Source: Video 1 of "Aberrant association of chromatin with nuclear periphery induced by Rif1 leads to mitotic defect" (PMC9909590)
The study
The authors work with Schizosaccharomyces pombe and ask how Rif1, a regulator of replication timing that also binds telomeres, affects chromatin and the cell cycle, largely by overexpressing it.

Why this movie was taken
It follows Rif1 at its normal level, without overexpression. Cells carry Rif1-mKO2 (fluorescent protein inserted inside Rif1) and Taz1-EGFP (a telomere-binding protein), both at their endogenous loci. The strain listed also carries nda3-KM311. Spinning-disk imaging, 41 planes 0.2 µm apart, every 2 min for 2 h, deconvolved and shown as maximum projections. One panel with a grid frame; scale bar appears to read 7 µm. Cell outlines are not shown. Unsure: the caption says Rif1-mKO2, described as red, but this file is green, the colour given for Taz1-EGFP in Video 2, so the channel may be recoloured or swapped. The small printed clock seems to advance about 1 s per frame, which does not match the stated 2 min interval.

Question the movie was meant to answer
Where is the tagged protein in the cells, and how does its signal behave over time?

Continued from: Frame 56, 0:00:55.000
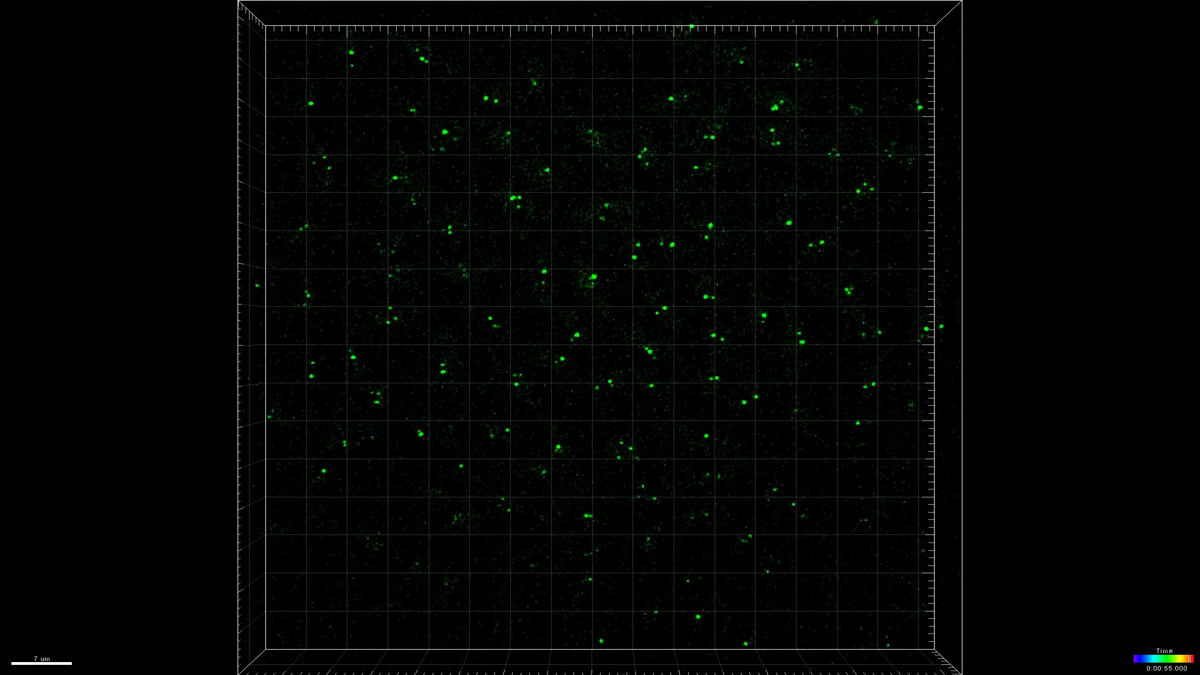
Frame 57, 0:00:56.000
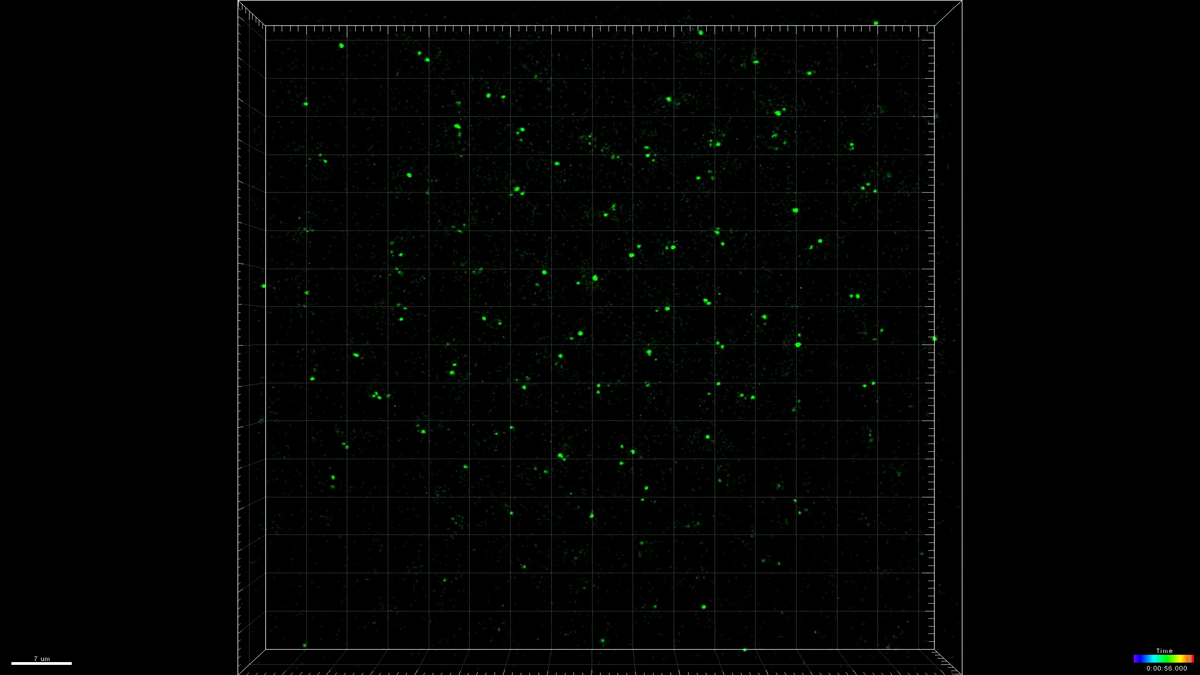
One nucleus probably enters anaphase now, while most others keep compact telomere foci. The nucleus near the top whose telomeres had spread into about six foci and then speckle now forms two weak sets about 3.5 µm apart. That exceeds its earlier single-nucleus span and fits a spindle starting to part sister chromosomes, and the declustering that came first makes a neighbour coming into depth less likely, though still possible. To its upper left, the group that had fallen to one faint focus is now only speckle; sister sets are not visible, so dispersal and a change in depth both remain open.

Just above centre, the two small foci close from about 1.6 to 1.3 µm, and one brightens, again favouring reclustering over mitotic entry. Toward the upper left, another pair dims, but one step cannot say why. The brightest central cluster keeps its strong focus and now has a weak one about 2 µm away.

Right of centre, one pair opens and another tightens without major loss, as mobile interphase clusters do. Several upper-left nuclei shift about 1.5 µm together toward the centre, while central ones barely move.

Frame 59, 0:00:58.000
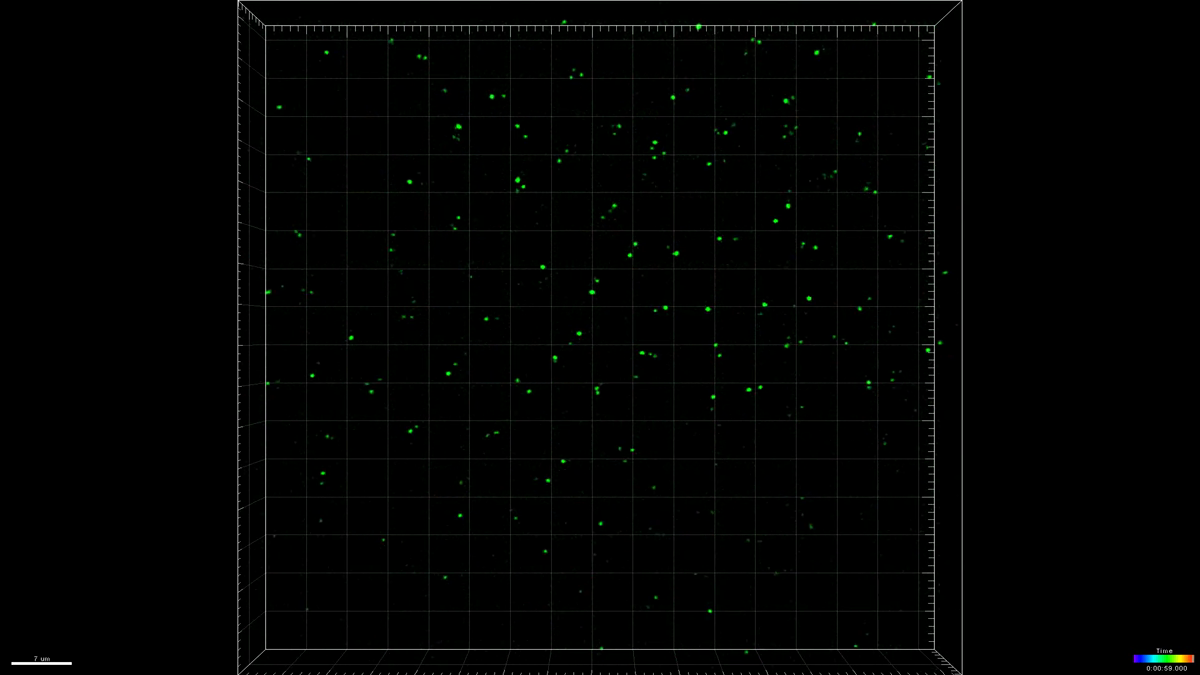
One nucleus probably continues into anaphase, while most keep compact telomere foci. The upper-central weak sets widen from about 3.5 to 5.5 µm in the first step, along the same line, supporting an elongating spindle over a neighbour coming into depth. Small foci lie nearby afterwards, but the sets cannot be matched confidently, so reclustering is unproven.

Just above centre, the nucleus holds about three foci within 2 µm, again arguing against mitotic entry. Right of centre, one bright focus becomes two bright ones about 2.2 µm apart: either telomere clusters resolving without protein loss or a neighbouring cell arriving.

The speckle vanishes everywhere in the last step, even between nuclei, while bright foci persist. That simultaneity suggests a display or processing change, not protein rebinding, so my earlier use of speckle as loosely bound or released protein was less secure than stated. The robust result is that tagged telomere clusters persist in most nuclei.

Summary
Fission yeast gathers its telomeres into a few clusters per interphase nucleus. Taz1 binds telomeric repeats and recruits Rif1; the signal shown here is most likely Taz1. From 0:00 most nuclei hold one to three foci, which shift, merge and resolve within about 2 µm.

Between about 0:00 and 0:42 (0-84 min at the stated interval), individual nuclei pass through probable mitosis: foci split into as many as seven to nine small points, two sets separate by about 6-9 µm, and compact foci gradually return. In several early divisions the Rif1 haze of the companion movie divides in step, which supports these calls although spindles and outlines are not shown. The cycles argue against a general nda3-KM311 arrest.

Cells begin to slide in regional groups from about 0:35, and more strongly after 0:41, while clusters rearrange reversibly. Division continues: one nucleus probably enters anaphase at 0:47-0:49 and another at 0:56-0:57, the second after its foci rise to about six. Groups of foci roughly double, from about 50 to about 95, by 0:57, consistent with proliferation, although cells moving into view may contribute. Speckle disappears everywhere in the last frame, a display change rather than a cellular response.

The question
The movie answers well for location and behaviour. The tagged protein sits mainly in a few compact foci per nucleus, as at 0:00, 0:36, 0:46, 0:52 and 0:58, fitting telomere clusters. These persist through interphase, disperse and divide during mitosis, then return (0:06-0:14, 0:22-0:30, 0:36-0:40). Bright foci do not become fewer over time, so no progressive loss is evident.

Which protein it is conflicts with the caption. The companion merged movie shows this same signal in the colour given for Taz1-EGFP. The partner channel shows a nuclear haze brightest at these foci, as expected of Rif1 on arms and telomeres. The files for Videos 1 and 2 therefore appear to be exchanged, and Rif1's own behaviour has to be read from the other file. Only the authors can confirm this.

Most mitotic dimming looks like declustering. In measured divisions the signal summed over the two sets was no lower than in the original nucleus while the peaks fell. Deconvolution, projection and display limits make this approximate, so some release cannot be excluded. The speckle is too unreliable to show protein on chromosome arms.

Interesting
Compact foci disperse within one or two frames at division but regather over many minutes (0:22-0:30). Dispersal may be switch-like, with clustering slower. Other work finds that condensin helps to drive declustering and sister-telomere separation (PMC10662949), so the fast step may follow chromosome condensation. Moderate confidence in the timing, low in the mechanism. Test with a spindle-pole marker and raw integrated intensity, with and without condensin activity.

Some separating sets keep distinct, bright foci, as in the central division at 0:17 and the left-of-centre one at 0:40, while others become speckle. Clusters may hold different numbers of telomeres, or sister telomeres may part at different times. Low to moderate confidence, since depth also varies. Test by counting foci against spindle length in the same cells.

Presumed sisters sometimes recover unequally (0:14, 0:30), perhaps through independent reclustering or unequal inheritance. Low confidence: one pair's difference reversed by 0:51, and sister identity was inferred. Test by tracking outlined lineages with a nuclear-envelope marker and comparing total signal between sisters.

